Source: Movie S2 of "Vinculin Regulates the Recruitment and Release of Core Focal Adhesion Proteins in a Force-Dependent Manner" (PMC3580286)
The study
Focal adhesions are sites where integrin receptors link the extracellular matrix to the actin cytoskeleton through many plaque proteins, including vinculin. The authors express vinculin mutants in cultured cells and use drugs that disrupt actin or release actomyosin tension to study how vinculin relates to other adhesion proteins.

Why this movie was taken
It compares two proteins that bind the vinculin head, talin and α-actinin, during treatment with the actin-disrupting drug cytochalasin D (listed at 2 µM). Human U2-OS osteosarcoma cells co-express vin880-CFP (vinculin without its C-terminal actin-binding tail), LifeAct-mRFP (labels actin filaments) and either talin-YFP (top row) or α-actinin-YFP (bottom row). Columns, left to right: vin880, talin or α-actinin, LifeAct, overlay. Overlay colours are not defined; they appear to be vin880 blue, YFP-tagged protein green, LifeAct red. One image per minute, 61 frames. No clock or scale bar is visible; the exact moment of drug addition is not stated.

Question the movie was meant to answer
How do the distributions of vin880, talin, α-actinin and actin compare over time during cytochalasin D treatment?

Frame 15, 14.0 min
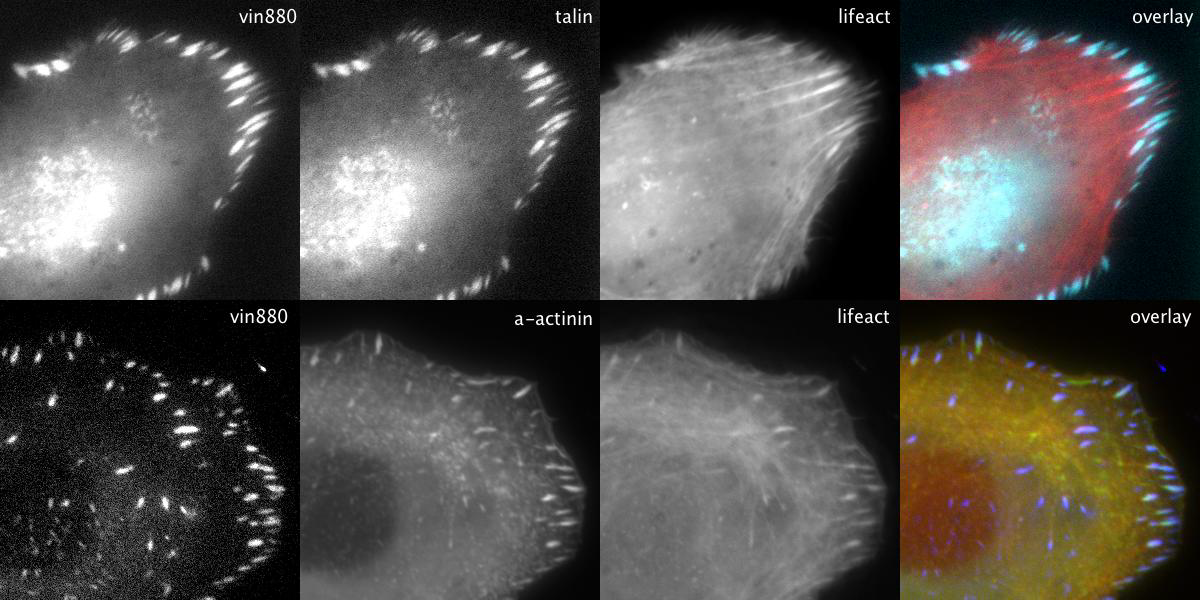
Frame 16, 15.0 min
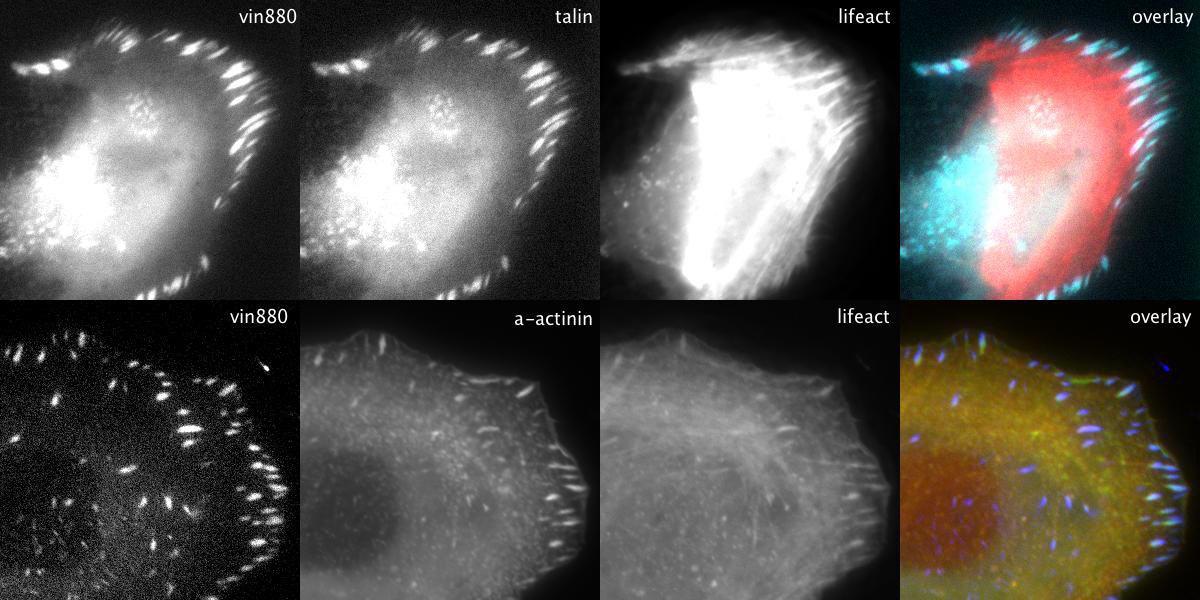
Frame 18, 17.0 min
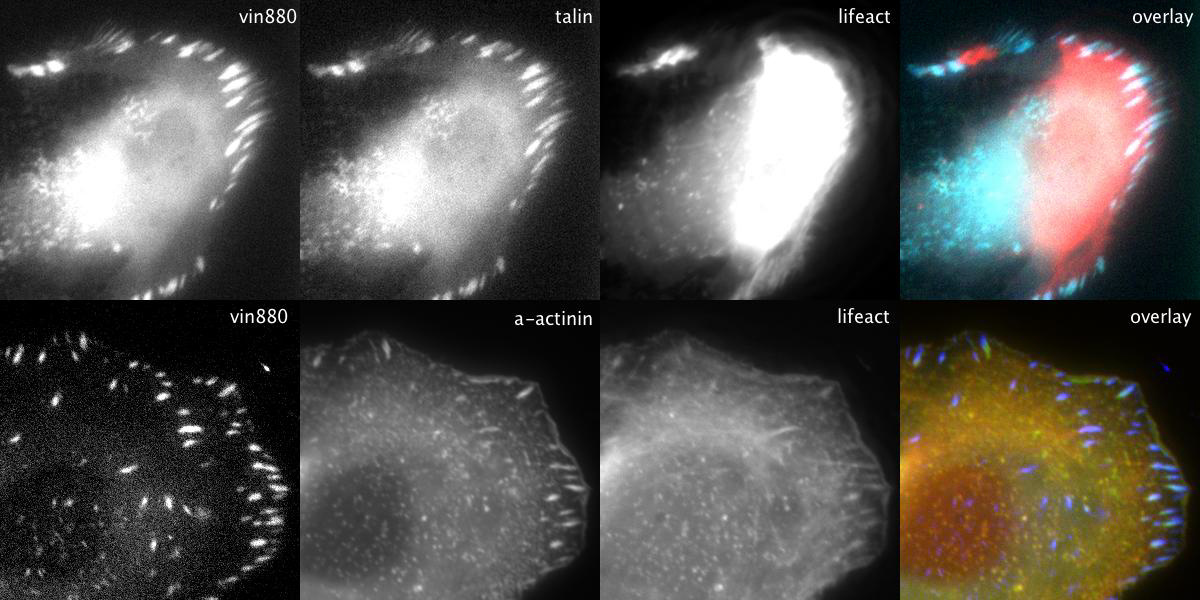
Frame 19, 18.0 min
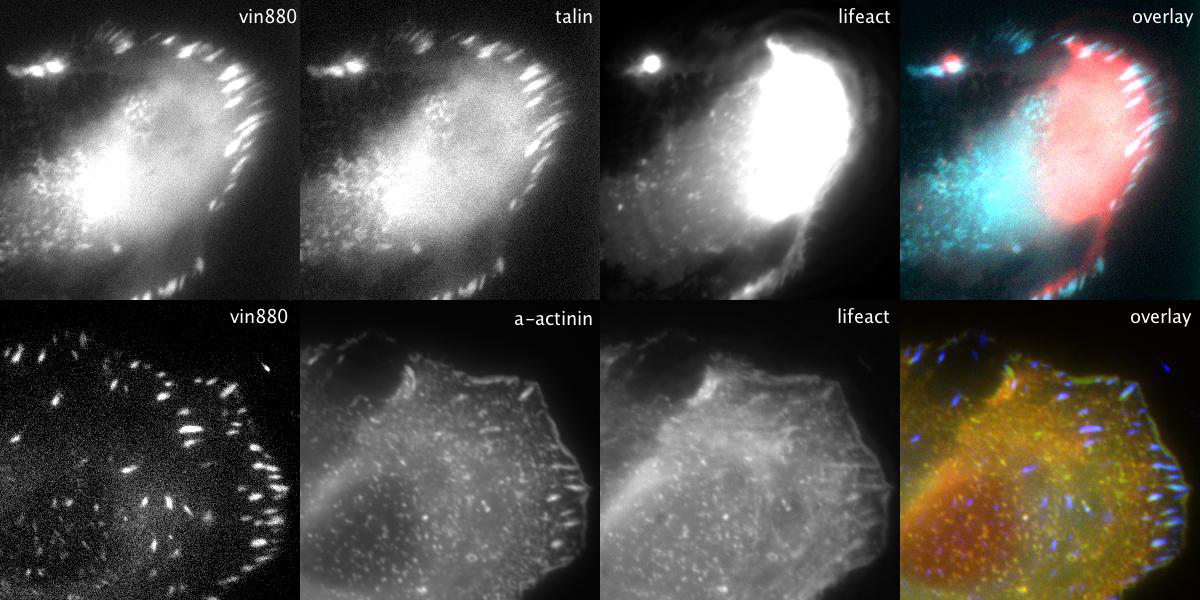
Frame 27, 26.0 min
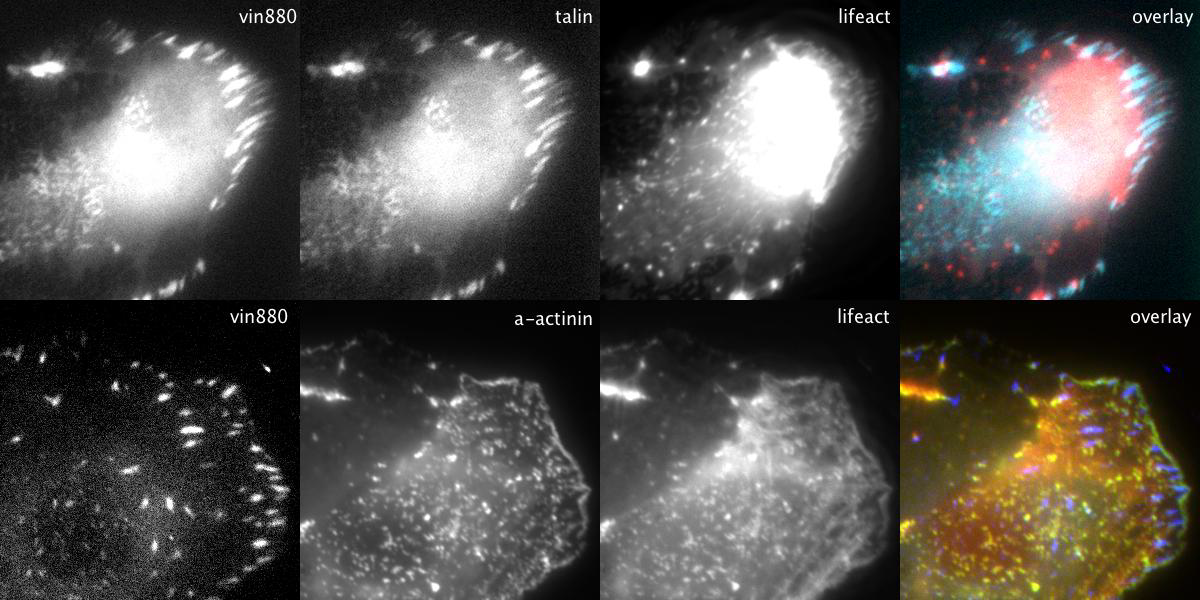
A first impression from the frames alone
Recoiling actin strips tailless vinculin from an adhesion although vin880 has no actin-binding tail. Seen: when LifeAct and α-actinin recoil at 18 min, this adhesion loses about half its vin880 in one frame, and a faint vin880 trace travels with the α-actinin streak. By 26 min the stripped upper-edge adhesions keep only about a quarter, while adhesions elsewhere barely dim. Known: vin880 lacks the tail that grips actin, but its head binds talin and α-actinin. Inference: some vin880 was mechanically coupled to actin through a head partner, so the plaque tore within itself. α-Actinin is the obvious candidate carrier because it moves in the same streak. This exception limits the simple picture of vin880 belonging only to the integrin side.

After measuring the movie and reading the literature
Recoiling actin seems to tear an adhesion
When a drug-weakened actin network snapped back in one cell, one adhesion lost about half of its tailless vinculin within a minute, and a small patch of it probably travelled off with the recoiling actin, although this vinculin cannot grip actin itself.

Limits first. This is one recoil in one cell, sampled once a minute. Of seven sizeable adhesions in the area that actin vacated, two lost vin880 abruptly and five kept 0.56-0.98. Integrin or membrane was not labelled, talin was not imaged in this cell, and the talin cell gave no independent support.

Vin880 lacks vinculin's actin-binding tail, and the source paper reports that it stays in adhesions while α-actinin leaves with actin. Between 17 and 18 min the weakened actin sheet tears. In that minute the largest upper-edge adhesion falls from 1.06 to 0.57 of its vin880 and loses essentially all its α-actinin; a neighbour falls from 1.05 to 0.70. Both end near 0.2. None of 43 adhesions elsewhere falls below 0.4 in frames 25-29, and drift or focus does not explain it. The loss is real and local to the tear, but most adhesions there resist.

Did the lost vin880 travel? A compact new spot appears beside the recoiled α-actinin and is gone from there a frame later, when vin880 rises by the moved α-actinin clump. Its amount is uncertain. Vin880 also rises where cytoplasm piles up along the recoiled edge, by as much per pixel as in the fragment box. Removing that trend leaves about a third of the adhesion's loss, a sum that 7.2% of null boxes reach. The peak is stronger evidence: z = 7.8, reached by 1.2% of null boxes, where α-actinin itself barely rose, so bleed-through is a poor explanation. A second transient trace at the left edge moves with α-actinin, though loss from its source was not detectable.

I judge partial tearing with co-transport likely (0.65), with dissociation plus cytoplasmic pile-up the main rival. The linking protein is untested. Talin is the simpler candidate because it binds both vinculin's head and actin; α-actinin is supported only by co-movement, and it left entirely while half the vin880 stayed. In the talin cell, talin and vin880 changes correlated little better during recoil than in a quiet frame pair once cytosol was filtered out (0.64 against 0.54).

Movie S1 shows recoils without a resolvable fragment. Figure S1B plots vin880 adhesion number nearly constant and area falling to about 70%, not attributed to tearing in the passages read. The nearest opened paper, PMC4686655, supplies the talin-actin route; what remains new is this one small exception. The 2007 paper PMC2064698 could not be read.

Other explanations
1. Loss plus pile-up: vin880 dissociates or is scattered when tension drops, and the local gain is thick recoiled cytoplasm. Explains most of the summed gain but not a compact spot off the α-actinin peak. 0.2.
2. A pre-existing dim vin880 spot at (106,60) dragged or brightened: it persists in frames 18-20 while the new spot is separate in the frame-19 profile, but at this resolution it may contribute. 0.1 as the whole trace.
3. Bleed-through from α-actinin-YFP: static α-actinin-bright structures have ratio 0.04-0.09; however, vin880 rises with α-actinin at piled-up edges (slope 0.44), so some bleed or shared thickness there is not excluded. It cannot make a peak where α-actinin rose only 4.8. 0.05.
4. Focus or drift: no shift, distant adhesions steady. 0.02.
5. Lift-off of plaque with membrane: not separable without a membrane or integrin label; the residual #1 keeps its place. 0.1, compatible with transport.
6. α-Actinin as carrier: co-movement only; α-actinin leaves #1 entirely while half the vin880 stays. 0.1 overall.
7. Bleaching: cannot be local to one edge in one frame.
These overlap and are not meant to sum to one.

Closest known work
PMC4686655 (nearest, opened): talin ABS2 and ABS3 bind actin, and vinculin binding to talin unlocks ABS2, giving a route by which tailless vinculin could be pulled. No vin880 recoil or tearing in the passages read.
PMC10479399 (opened; preprint of PMC10733299, not opened): talin and vinculin speckles flow with actin, stay put or switch; 4.1% of talin links both. Single molecules in lamellipodia, not plaque rupture; no tailless vinculin in passages read.
PMC3580286 (source, opened): same cell; states vin880 stability.
PMC3243729 (abstract only): talin stretched by actin in cells.
PMC2064698: could not be opened.
What is left as new: one cell in which 2 of 7 adhesions lost vin880 abruptly at actin recoil, with a small co-moving trace.

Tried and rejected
Withdrawn after checking: the 69% mass balance (pile-up correction leaves about a third of #1's loss, 18% of the three adhesions' summed loss) and the talin-cell r = 0.92 as support (mostly shared cytosol; filtered 0.64 against 0.54 null). LifeAct-puncta bleed estimate in the talin cell was inconclusive. Box sum in a check was not background-corrected. Movie S1 inspected, no fragment resolved. Searches 22-24, 27-30, 34, 35 found no report of tailless vinculin carried by recoiling actin. Cannot be run here: integrin or membrane label, faster imaging, talin and α-actinin in the same cell, single-label bleed controls.

